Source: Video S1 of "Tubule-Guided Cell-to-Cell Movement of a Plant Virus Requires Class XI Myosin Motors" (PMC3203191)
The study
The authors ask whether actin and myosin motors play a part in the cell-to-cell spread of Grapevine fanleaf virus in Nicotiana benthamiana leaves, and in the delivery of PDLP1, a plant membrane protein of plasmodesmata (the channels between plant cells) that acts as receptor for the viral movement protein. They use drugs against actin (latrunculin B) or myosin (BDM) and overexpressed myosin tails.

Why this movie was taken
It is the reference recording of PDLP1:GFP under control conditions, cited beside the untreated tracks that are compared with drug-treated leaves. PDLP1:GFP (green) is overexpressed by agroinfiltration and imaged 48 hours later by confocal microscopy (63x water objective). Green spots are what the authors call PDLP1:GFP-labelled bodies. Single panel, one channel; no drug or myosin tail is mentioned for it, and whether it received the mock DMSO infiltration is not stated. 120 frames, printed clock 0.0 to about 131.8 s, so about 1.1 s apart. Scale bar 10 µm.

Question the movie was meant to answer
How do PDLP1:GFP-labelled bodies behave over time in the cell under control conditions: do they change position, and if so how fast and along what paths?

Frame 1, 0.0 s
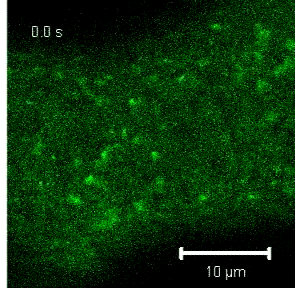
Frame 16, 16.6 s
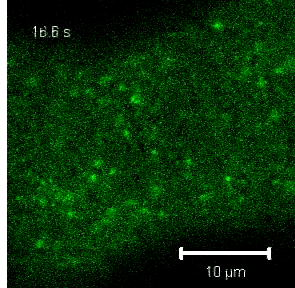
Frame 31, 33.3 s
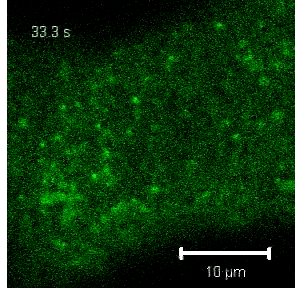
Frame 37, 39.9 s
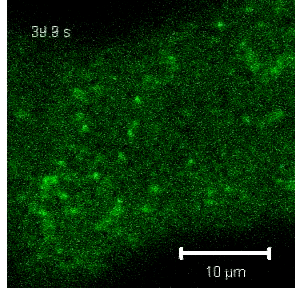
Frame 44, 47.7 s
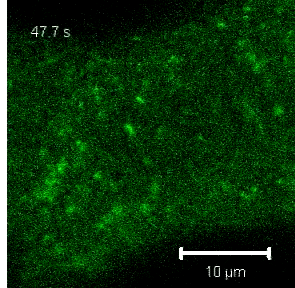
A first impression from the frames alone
A set of parked bodies keeps its geometry for about 132 s while carriers move past within a few µm. Seen: the parked bodies shift together by about 2 µm while their mutual distances barely change, even as neighbours run at 1-4 µm/s. Inference: they are held by something more rigid than flowing cytoplasm. Plasmodesmata are plausible because PDLP1 is known to reach them, and carriers held at ER-plasma membrane contacts are the alternative. If they are plasmodesmal deposits, the authors' category of 'bodies' would mix delivered and travelling PDLP1, and average track speeds would depend on the mix.

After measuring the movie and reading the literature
Some PDLP1 spots stay fixed amid moving ones
In one leaf cell where many glowing PDLP1 spots stop, start or dash about, seven of 41 spots tracked from the start keep their positions relative to each other to within about 0.3 micrometre for 100 frames (about 110 s) or more, but the movie cannot say what the seven are or what holds them.

Nothing in this single-channel movie can identify the parked bodies. A Golgi marker, callose stain, z-stack and FRAP are all missing, so the reader's plasmodesma idea stays untested. What can be tested is the geometry, and that is real.

Plant organelles are normally driven along actin, so a spot that stays put is probably held by something. Of 41 bodies present at the start and linked for at least six frames, nine remain near the end and the rest leave, wobble off or fade below threshold. Seven (edge, A, B, C, D, G, P) keep their mutual distances to within 0.29 µm; removing a common drift of about 1.85 µm leaves 0.12 µm, with almost no stretching or rotation. Four of the seven were used to estimate the drift; the other three fit independently. Control boxes almost never keep a bright maximum, and strongly wrong drift vectors lose most spots. Seven other long-dwelling spots creep, or are broader, so the parked set is less uniform than the reader thought.

Traffic is seen beside some of them only. A brighter body arrives beside B at about 2 µm/s, halts and leaves while B remains. Five of seven have at least one close bright pass; D and the edge body have none.

The focal plane creeps: the cell outline widens, and central spots dim while those near the edge mostly hold or brighten. This suggests a curved cell face, by inference. Diffuse background does the same, so it does not single out the parked bodies. If the face is the outer wall, ordinary plasmodesmata are not expected; if it is an inner wall, they could be there.

Paused Golgi or carriers tethered at ER-plasma membrane contacts are at least as likely. Others here park for 30-60 frames and then vanish, Golgi tracks in Fig 3A show compact clusters joined to runs, and immobile contacts are known in this tissue. Long dwellers are smaller and steadier on average, but also brighter; ranges overlap, and some dim fixed spots were broken into short tracks.

The paper calls the bodies mobile and gives a mean speed, yet Fig 3B already draws at least one immobile track and several compact ones. That an average depends on the mix is reasonable but unmeasured; drift itself adds only 0.014 µm/s. What is new is a count and a geometry in one cell, an instance of known behaviour.

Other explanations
1. Plasmodesmata. For: small, fixed, and PDLP1 accumulates at plasmodesmata in this system (Fig 4A). Against: A, B, C lie 6-9 µm inside the cell outline on what looks like a periclinal face; an outer epidermal wall borders no cell, so ordinary plasmodesmata are not expected there (established knowledge). The face is not known: an inner wall touching mesophyll could carry them. Fig 4A shows puncta on side walls, but it is a section through the side walls and says little about faces. 0.3.
2. Golgi or post-Golgi carriers anchored at ER-plasma membrane contacts. For: Man1:RFP Golgi tracks in Fig 3A include compact clusters, some joined to a run; immobile SYT1 contact sites in N. benthamiana; Golgi-ER attachment and possible ER anchor points; H, I, K park for 30-60 frames then disappear or leave. Against: none of the seven is seen to run off; they are smaller on average. 0.45.
3. PDLP1 patches on plasma membrane away from plasmodesmata, from overexpression. Fits geometry; no marker. 0.1.
4. Autofluorescent or surface specks, most plausible for the bright edge body (amplitude 84 to 85); no unlabelled control. About 0.1, remainder 0.05 other.
5. Replacement by successive bodies: no detection gaps at 1.1 s in A, C, edge, P, G; B and D miss 2% of frames. Under 0.05 as an account of the set; molecular exchange inside a spot is untested.
6. Registration or overlay artefact: overlay and scale bar stay put while cell and spots move; wrong drift vectors lose spots. Rejected.

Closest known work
Nearest: PMC3203191 itself (opened): Fig 3B already draws compact and immobile PDLP1:GFP tracks in mock cells, undiscussed. Left as new: the count, the rigid geometry of seven bodies and their contrast with bodies that leave; not their identity.
PMC2944810 (opened, passages): PDLP1:GFP at wall foci at the base of viral tubules, secretory cargo; same marker and host; the passages read do not score fixed against moving bodies. PMC5100027 (opened, passages): stable SYT1 puncta at immotile ER-plasma membrane contacts in N. benthamiana epidermis; same fixed behaviour, different protein. PMC4033215 (opened, passages): persistent ER, possible anchor sites, Golgi attached to ER; no PDLP1. PMC13680970 (opened, passages): organelle runs versus 'wiggling' pauses in N. benthamiana epidermis; same kind of mixture, no PDLP1. PMC8745698 (opened, passages): cellulose synthase vesicles static 60-90 s; similar dwell, different cargo. PMC5853478 (opened, passages): Golgi-ER tethering, cites the stop-and-go paper; no PDLP1. PMC4231120 (opened, passages): PDLP1 at plasmodesmata and haustoria; no movement analysis found. PMC59480 (Nebenführ 1999, stop-and-go Golgi): could not be opened; title seen in the PMC5853478 reference list only.

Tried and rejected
Stationary overlay or duplicated frames (rejected). Drift alone: explains the common shift, not the contrast with bodies that leave. Jitter as a class separator: overlaps at matched brightness. Size as a separator: difference of medians only; long dwellers F and N are 1.1-1.3 µm, short-dwell K is 0.56 µm. 'Carriers move past within a few µm' for every body: not supported for D and edge within 2 µm. The 88 persistent maxima in a check include weak texture and edge structure and are not a body count. No automated speed distribution: identity is ambiguous at 1.1 s, so the reader's 1-4 µm/s is supported only by one hand-checked visitor and the paper's means.

